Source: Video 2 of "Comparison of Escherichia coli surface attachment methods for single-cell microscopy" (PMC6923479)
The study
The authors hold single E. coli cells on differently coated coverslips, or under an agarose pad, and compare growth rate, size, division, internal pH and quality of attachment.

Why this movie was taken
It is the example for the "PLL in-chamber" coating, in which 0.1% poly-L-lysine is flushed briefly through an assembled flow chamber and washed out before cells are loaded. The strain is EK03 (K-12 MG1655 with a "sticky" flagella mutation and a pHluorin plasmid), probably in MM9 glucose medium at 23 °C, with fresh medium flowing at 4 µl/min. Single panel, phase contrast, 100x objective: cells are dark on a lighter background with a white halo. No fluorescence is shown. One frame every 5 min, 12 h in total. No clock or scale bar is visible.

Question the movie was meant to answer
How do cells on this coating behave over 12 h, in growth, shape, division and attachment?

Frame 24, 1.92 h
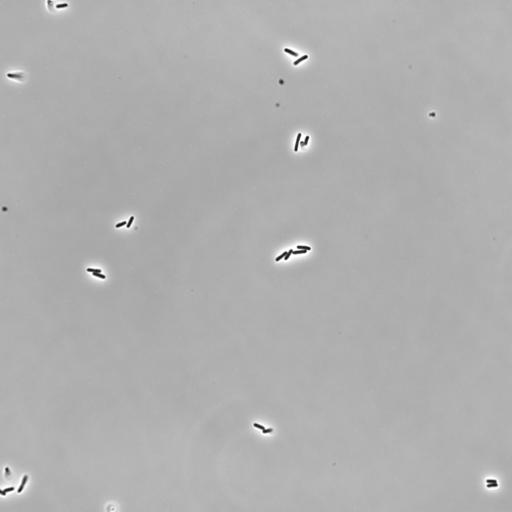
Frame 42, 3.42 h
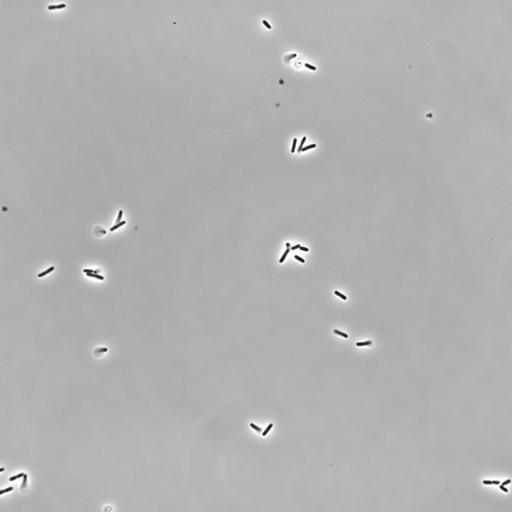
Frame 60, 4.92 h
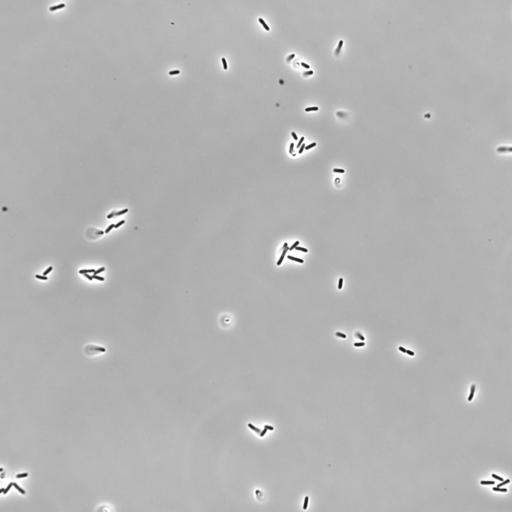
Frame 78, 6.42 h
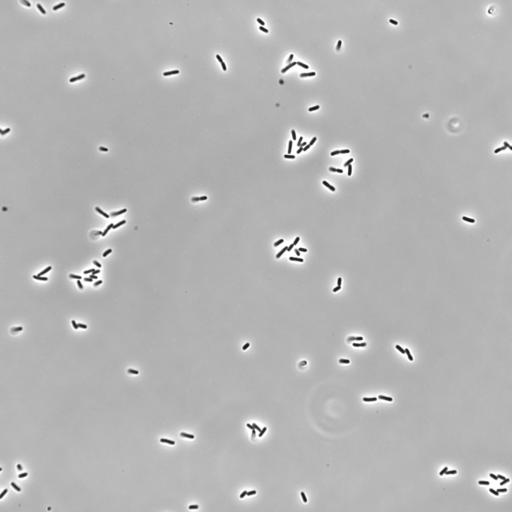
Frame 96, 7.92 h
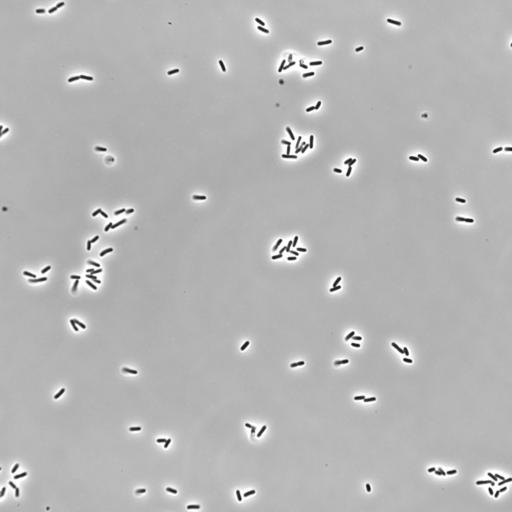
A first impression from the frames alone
The landing burst near 5.08 h coincides with reorientation of cells already attached. Seen: between 4.92 and 5.08 h, while many full-length rods appear across the field, resident cells also change. The tilted rod atop the left-hand group becomes two flat rods in a V, the pole-held cell beside it shows a smaller blur, the ringed upright body at the base of the upper central group is replaced by a flat horizontal rod, and the isolated upright cell left of the lower centre disappears. Firmly flat neighbours barely move. Inference: one brief mechanical event, such as a flow pulse or pause, bubble passage or chamber knock, may have released cells upstream, laid standing cells down and removed weakly held ones. That would make it an accidental detachment assay that sorts flat from pole-held cells. Chance overlap with ordinary divisions is possible for individual cells.

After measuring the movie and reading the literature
Bacteria landing burst overlaps ordinary cell changes
In one five-minute step six drifting bacteria landed at once while seven changes were seen among cells already there, but in the eight other steps with four or more landings resident cells changed exactly as often as usual, so the overlap is probably chance.

The first reader saw many rods land near 5.08 h and thought cells already on the glass moved at the same moment, as if one jolt had swept the chamber. No pump or stage log exists and frames are five minutes apart, so the cause cannot be tested here. What can be tested is whether landings and resident changes go together.

The landing burst is visible. Between frames 61 and 62 six new rods appear, the most of 144 steps, where about one is usual. After allowing for 144 looks it is suggestive.

The resident changes are visible too, but the reader pooled two steps. The pole-held cell shrinks at 60->61; the V, the ringed body and the lost upright cell belong to 61->62. One obviously loose tilted cell keeps its lean through that step and lies down at 62->63.

Scored automatically, residents show seven events among 47 objects where three are expected, second of the last 104 steps. Residents undisturbed for half an hour give three against one, p=0.10. Combined with landings this is the top step of the film, p=0.053. It is borderline, and was chosen because it stood out.

The deciding count is elsewhere in the film. Nine steps have four or more landings. The eight others give 46 resident events against 46.2 expected. One of them, step 137, does have an excess, 13 against 7.4; two have a deficit. In three better-attached films the strongest landing steps show no significant excess. The weakly sticking APTES film does show coupling (134 against 115.5, p=0.05), so it can happen where cells hold poorly.

The sorting of flat from loose cells is not secure at this step: flat 1/36 against loose 4/11 by one measure, but 2/10 by the better one, p=0.20. Dim, loose-looking objects change more than dark ones throughout this film. Thirty-five of 36 dark objects stayed within two pixels and the frame did not jump, which argues against a lasting knock.

Newcomers settling is my inference for part of the turnover: landings predict changes one step later here, but not in the other three well-attached films.

The source paper's figures and supplement show no landings in time. A later study already counts E. coli shedding and re-landing under slow flow, with upstream cells re-landing after about 280 minutes. What is left is one borderline coincidence. A single flow hiccup remains possible, about one in five. By file number the coating may be PLL rinsed; that is inference.

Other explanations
1. One brief flow pulse or pause (about 20%). For: landings first of 144, resident events second of 104, losses joint top 3; syringe pumps can give unsteady low flow (PMC7231304); coupling seen in the APTES film. Against: 46/46.2 at the other bursts (though one pulse need not repeat); a loose tilted cell keeps its lean through the step; posture contrast 2/10 by the better metric, p=0.20. No pump log: untested.
2. Shedding upstream, raising landings only (about 5%). For: drifting streaks in frames 61, 63, 64. Against: such streaks also occur later; streak rate was not counted.
3. Chamber knock or stage jump (about 3%). Against: 35/36 dark objects stay within 2 px, frame shift small. A knock that returns to place between frames is not excluded. The dark dust spots appear at similar places in another film, so they are not a sample marker.
4. Bubble (about 2%). Against: median grey stays 179 and most cells remain; a bubble passing between frames would not be imaged.

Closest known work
PMC11263347 (opened, passages): nearest. E. coli under flow; detachment and reattachment counted at 10 frames/s; at the lowest shear most detached cells reattach 5-10 um away, and after about 280 min upstream cells re-land and speed up the attached count. Same: shedding and re-landing under slow flow, at a similar time. Differs: no single burst or sorting by posture in the passages read. Left as new: only one borderline coincidence.
PMC7231304 (opened, passages): syringe pumps give unstable low flow; no bacteria.
PMC2818839 (abstract only): substrate affects how E. coli daughters arrange after division.
PMC6923479 (source, opened): APTES detachment and flatness score only.

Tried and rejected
Cumulative drift correction reached 13 px in x; per-step registration used instead (7 landings became 6). Dust as a motion marker rejected. Patch correlation missed the V, so changed-pixel events were preferred. A parallel run returned nothing and was redone (18).
Reader's other burst, 0.17-0.25 h (step 3): 2 landings, 0 changes among 11 objects.
Withdrawn from my first version: that resident changes were 'scored blindly' (they were scored automatically, with the step known); that no other landing peak shows excess (step 137 does); that APTES coupling is slight (0.27-0.44).
Loose cells change more than flat over the whole film: 7.8% against 3.4% per step by patch correlation, 58/711 (8.2%) against 395/8030 (4.9%) by changed pixels without step 61. These are object-steps, not independent cells, so the p values overstate it. Dim objects may also correlate worse simply through noise.
MOESM2 by patch correlation gave a negative same-step coupling (rho -0.29, p=0.02), unexplained.

